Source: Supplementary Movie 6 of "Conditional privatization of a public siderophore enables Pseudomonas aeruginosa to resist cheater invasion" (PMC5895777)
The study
The authors image single P. aeruginosa cells under stress (violet light or antibiotics) and ask how the bacteria handle pyoverdine (PVDI), a fluorescent iron-scavenging molecule they secrete, and what it does for them.

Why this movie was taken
It is one of a set comparing strains under the same light stress. The text indicates the double mutant ΔpvdAΔfpvA, which can neither make PVDI nor take it up from outside, with 5.0 µM purified PVDI added to iron-limited medium. Cells sit in a flow cell under 405 nm light (3.00 mW per square cm). Bright-field (gray) is overlaid with confocal channels: blue, PVDI; bluish green, H2DCFDA, a dye for reactive oxygen species; vermillion (red), propidium iodide, a stain for damaged cells. Single panel; the printed clock runs from 00:00:00 to 05:00:00 (5 h) over 16 frames, about 20 min apart if evenly spaced. Scale bar: 2 µm in the movie list, but 4 µm in the matching figure; unsure which is right.

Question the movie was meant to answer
During hours of violet light, do the three fluorescent signals change in these cells, and if so, in which cells and when?

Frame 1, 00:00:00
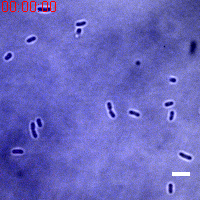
These are single *Pseudomonas aeruginosa* rods living on little iron. Normally the cell builds PVDI, using PvdA to make a hydroxyornithine building block, finishes it in the periplasm and secretes it. Outside, PVDI binds ferric iron, which quenches its fluorescence. The receptor FpvA then brings the complex back into the periplasm, where iron is released and PVDI recycled. This double mutant lacks both ends of that loop, so its PVDI should come only from the medium and should not enter through FpvA. Violet light probably generates reactive oxygen species through endogenous photosensitisers such as porphyrins. The experiment asks whether PVDI still gathers in stressed cells, and how that relates to oxidation (H2DCFDA) and envelope damage (propidium iodide).

At the start the cells look intact and unstressed: none shows distinct H2DCFDA or propidium iodide signal. PVDI signal fills the field, as expected for added siderophore, and no cell stands out as enriched. The rods' darkness is largely bright-field contrast, so it does not prove they exclude PVDI. Several rods are pinched at the middle, so the population was probably growing and dividing before exposure. Rod lengths of roughly 2–3 µm, typical for this species, favour the 4 µm scale bar.

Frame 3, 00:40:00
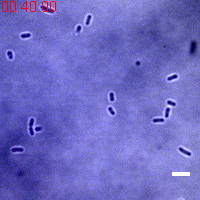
These cells are still alive and working after 40 minutes of violet light, so any oxidative load is probably being contained. The constricted rod at the centre completes division within the first 20 minutes, and its two daughters then move apart. The long rod on the left constricts more deeply into two. This supports the earlier reading of a dividing population. Other rods lengthen little, so growth is probably slow, as expected with scarce iron and no FpvA route to use the added PVDI.

The cells also crawl and pivot: one joins a neighbouring pair, another swings from end-on to flat, and one leaves the field. They travel in different directions, so flow alone is a poor explanation. Type IV pilus twitching is likely, though pili are not visible.

No cell shows distinct H2DCFDA or propidium iodide signal, and none becomes enriched in PVDI over the surrounding medium, so neither detectable oxidation nor envelope damage has begun.

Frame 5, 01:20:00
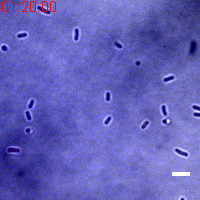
Envelope damage is probably beginning in one cell while the rest stay intact. The short rod beside the right-hand cluster now carries faint, patchy propidium iodide signal, although no rod of that cluster was stained at 00:40. The dye normally reaches DNA only after the membrane becomes leaky, so this suggests partial permeabilisation.

The long rod at lower left has a weak propidium iodide tint too, but it is poor evidence of light damage: it was there at 00:00, strengthened a little until 01:00 and then stopped rising. Extracellular DNA on a surface can also bind this dye around living cells (PMC6482146), so the stained material may lie beside or under the rod.

No rod shows distinct H2DCFDA signal. Oxidation may be below detection, or leaky cells may lose the dye, so the order of oxidation and damage is open. No rod becomes brighter in PVDI than the medium.

Other cells still function: the constricted pair on the left separates after 01:00, and several rods tip upright, leave or arrive. The small leftward shift shared by many rods is sample drift, not crawling, but the rearrangements beyond it still suggest active motility.

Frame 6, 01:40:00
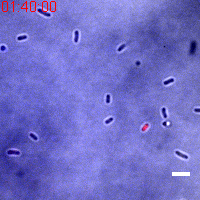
The short rod beside the right-hand cluster now loses its permeability barrier. Its propidium iodide signal rises from faint patches to strong staining along the whole rod within 20 minutes, confirming the damage suspected at 01:20. The dye has probably reached the nucleoid and brightened on binding DNA, which implies that both outer and inner membranes are leaky. The rod keeps its length and outline, so it is permeabilised but not burst. *P. fluorescens* under 405 nm light likewise takes up this dye without obvious lysis (PMC8005082). PVDI signal inside the rod does not rise with the stain, so the leak brings no visible influx of siderophore.

Damage is uneven. The long rod at lower right starts to gain both H2DCFDA and propidium iodide, weakly and together, so slight oxidation and slight leakage are probably starting within the same 20 minutes. The tint at the lower-left long rod is no stronger than before.

Other cells remain motile: one above centre pivots sharply, and the separated left-hand daughters have left their places. No intact rod is visibly enriched in PVDI.

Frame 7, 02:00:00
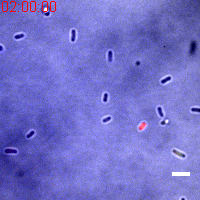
The long rod at lower right is now probably oxidised and leaky at once: H2DCFDA and propidium iodide signal have more than doubled together along its length since 01:40. Esterases in the cell trim H2DCFDA and oxidants then make it fluoresce, so the rod probably still holds active enzyme and enough envelope to retain the product, while some propidium iodide already gets in. At 20-minute sampling neither change can be placed first.

The already permeable short rod stains more strongly and evenly with propidium iodide and shows at most a trace of H2DCFDA signal. Leakage therefore came first there by about 20 minutes, unless its oxidised dye was escaping; cells may fail differently.

The tilted rod in the right-hand cluster has a faint H2DCFDA-like tint, too weak to call. The tint at the lower-left long rod does not rise. Most others look intact, and some still pivot or tip upright beyond the shared drift, including the rod at the top edge. No intact rod gathers PVDI above the medium, consistent with the missing FpvA route.

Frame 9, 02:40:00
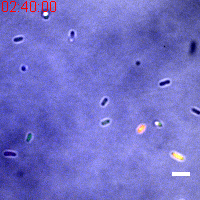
Oxidation is now spreading through the population, and cells differ in whether leakage comes with it. The short rod at lower left gains clear H2DCFDA signal by 02:40 without propidium iodide, so its membranes probably still exclude that dye. The lower of the two central rods behaves differently: weak H2DCFDA signal from 02:20 is joined by weak propidium iodide by 02:40. The tilted rod near the permeable short rod also shows both dyes, confirming the faint tint at 02:00.

The long rod at lower right brightens in both dyes, so it is heavily oxidised and leaky. The short permeable rod builds up clear H2DCFDA signal, strongest at 02:40, an hour after propidium iodide flooded it; leakiness therefore does not always prevent retention of oxidised dye. The one-sided signal at 02:20 is offset from the cells' outlines, so it does not show polar damage.

The tint at the lower-left long rod is unchanged. Other rods tip, arrive or leave, suggesting some still move. No intact rod visibly accumulates PVDI; pale rims on damaged rods cannot establish entry.

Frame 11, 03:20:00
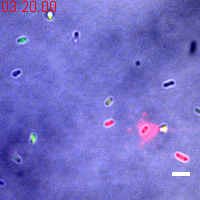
The most damaged cells now lose H2DCFDA signal while propidium iodide remains. The short permeable rod and the long rod at lower right lose it by 03:00; the lower central rod, mixed at 03:00, loses it by 03:20. Other rods brighten meanwhile, so bleaching alone is unlikely. Widening leaks probably let the oxidised dye out, though propidium iodide could also quench it. In the central rod the two dyes rose together, so oxidation is not shown to come first there.

The short permeable rod becomes extremely bright in propidium iodide by 03:00, suggesting that the dye now reaches much more nucleic acid. The surrounding glow is weak evidence of spilled DNA: faint spots on several sides, about 3.5 µm out, look like optical ghosts of the rod, and its outline persists.

The lower-left long rod pivots at 03:00 and its old tint stays behind, so that stain lay outside the cell; by 03:20 the rod gains H2DCFDA itself. The upper-left rod gains H2DCFDA alone, the short lower-left rod adds propidium iodide to it, and the upper central, right-edge and tipped top rods take up both. The dark rod at right remains unstained. No intact rod visibly concentrates PVDI.

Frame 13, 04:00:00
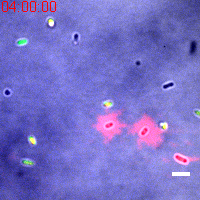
Permeabilised cells keep gaining propidium iodide, so more nucleic acid is probably becoming accessible as their envelopes fail. The lower central rod becomes extremely bright from 03:40, and the long rod at lower right roughly doubles in signal between 03:40 and 04:00. The plumes and clouds around them do not securely show released DNA: all three rods have a streak on the same side and spots at the same 3.5 µm spacing, and around the lower-right rod these spots share the rod's tilt, as optical ghosts would. Some release could hide in the glare. All three keep their rod outline, which argues against explosive lysis, where cells round up and are destroyed (PMC4834629).

Earlier stages advance elsewhere. The short lower-left rod, oxidised before it leaked, gains more propidium iodide, and the long lower-left rod follows, with clear H2DCFDA and weaker propidium iodide by 04:00. The upper central rod and the tipped top rod brighten in both dyes. The upper-left rod brightens in H2DCFDA alone, so its membranes probably still hold.

The dark rod at right remains unstained, and an unstained long rod visits briefly at 03:40. No intact rod visibly concentrates PVDI; white patches in tilted cells may only be overlapping signals.

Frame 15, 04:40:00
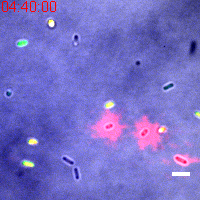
Oxidation is now reaching cells that had held out, while already oxidised cells lose their permeability barrier. The dark rod at right, unstained through 04:20, shows dim H2DCFDA signal along its length at 04:40, and the upright cell at far left gains a similar tint from 04:20. Neither shows propidium iodide, so their membranes probably still hold.

Propidium iodide strengthens steadily in the long lower-left rod and the right-edge rod, both already H2DCFDA-positive, and the upper central rod becomes strongly double-stained. The lower-left rod supports oxidation before leakage; the upper-left rod remains essentially H2DCFDA-only well over an hour after it first lit up, so the delay varies.

The glow around the two brightest rods has nearly stopped growing, so their staining may be close to its limit, and no further rod reaches that state. Two unstained rods appear end to end near the lower left, perhaps recent sisters; their earlier light exposure is unknown, so they need not be resistant. No intact rod clearly concentrates PVDI.

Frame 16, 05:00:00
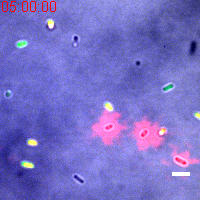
Oxidation deepens sharply in the dark rod at right: its dim H2DCFDA signal of 04:40 becomes clear along the whole cell, still without propidium iodide, so its defences are probably failing before its membranes. The upper-left rod stays essentially H2DCFDA-only and the upright far-left cell strengthens only modestly, so timing still varies between cells. The short lower-left rod is now more evenly double-stained.

The glow beside the lower-right rod broadens toward the ghost spots on one side, so it fits a still brighter propidium iodide stain at least as well as further release. The two older glows hardly change. The double-stained rod above the central one pivots; with leaky membranes, passive tugging is as likely as pili. One of the two unstained rods leaves and the other shifts, so motility or weak attachment persists.

Over five hours, oxidation and leakage spread unevenly. Several rods are oxidised first, several take up both dyes together within the 20-minute sampling, and one leaks first. No intact rod clearly concentrates PVDI, consistent with a need for FpvA, though testing that requires the other strains.

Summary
*P. aeruginosa* normally secretes PVDI and recovers ferric-PVDI through FpvA; this double mutant should do neither, so its PVDI comes from the medium. Violet light probably makes reactive oxygen species faster than the cells can clear them. Through about 00:40 the cells cope: rods divide, pivot and crawl. By 01:20 one short rod takes up faint propidium iodide, and by 01:40 it is clearly permeable. H2DCFDA signal appears weakly by 01:40–02:00 and spreads from 02:40. The order varies: the upper-left rod, both lower-left rods and the dark rod at right are oxidised first; the lower-right, central and right-edge rods take up both dyes within the same 20 minutes; the short rod leaks first. Three rods lose H2DCFDA by 03:00–03:20 and become extremely bright in propidium iodide, keeping their outlines. At 05:00, of 14 rods in view, six carry both dyes, three only propidium iodide, three essentially only H2DCFDA, and two neither: a tipped cell near the top and a late arrival.

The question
The movie answers the question partly. H2DCFDA and propidium iodide clearly rise, in most cells but at different times. Frames 01:20–01:40 show the first leakage, 02:00–02:40 the spread of oxidation, 03:00–03:20 the loss of H2DCFDA from leaky rods, and 04:40–05:00 the late oxidation of the rod at right. PVDI does not clearly rise in any intact cell, nor visibly with leakage. In the companion wild-type movie (Movie 3), rods stand out strongly in PVDI against a dark medium. Loss of FpvA-dependent uptake fits, but bright PVDI in this medium could hide modest accumulation, and FpvB, a poor PVDI transporter (PMC9973354), should remain. Rods without PVDI accumulation (Movie 4) also gain H2DCFDA and then propidium iodide, whereas where added PVDI is reported to protect (Movie 5) only one rod among dozens clearly gains H2DCFDA. The comparison suggests that PVDI in the medium alone does not protect, but single fields cannot prove it.

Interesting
First, all three rods that end with propidium iodide alone had leaked before or together with visible oxidation; both lower-left rods, oxidised first, still hold H2DCFDA an hour after leakage. Early leakage may mark a more severe envelope failure. Confidence is moderate with so few cells; faster imaging of many rods with a cytoplasmic fluorescent protein would test it.

Second, the lower-right and lower central rods lose H2DCFDA before their propidium iodide signal surges, at 03:40–04:20 and 03:40. Small molecules may escape before DNA becomes fully accessible, which makes quenching by propidium iodide less likely there. The clouds around the bright rods are largely optical ghosts, so DNA release remains unproven. Unsaturated exposures, DNase I and a second impermeant DNA dye would separate glare from DNA.

Third, the two central rods, probably sisters from the division before 00:20, diverge: the lower loses H2DCFDA by 03:20, while the upper, which lights up about 20 minutes later, is still double-stained at 05:00. Unequal inheritance of iron, catalase or old envelope could explain this, as could chance. Confidence is low with one pair; many tracked lineages with a catalase reporter would test it.

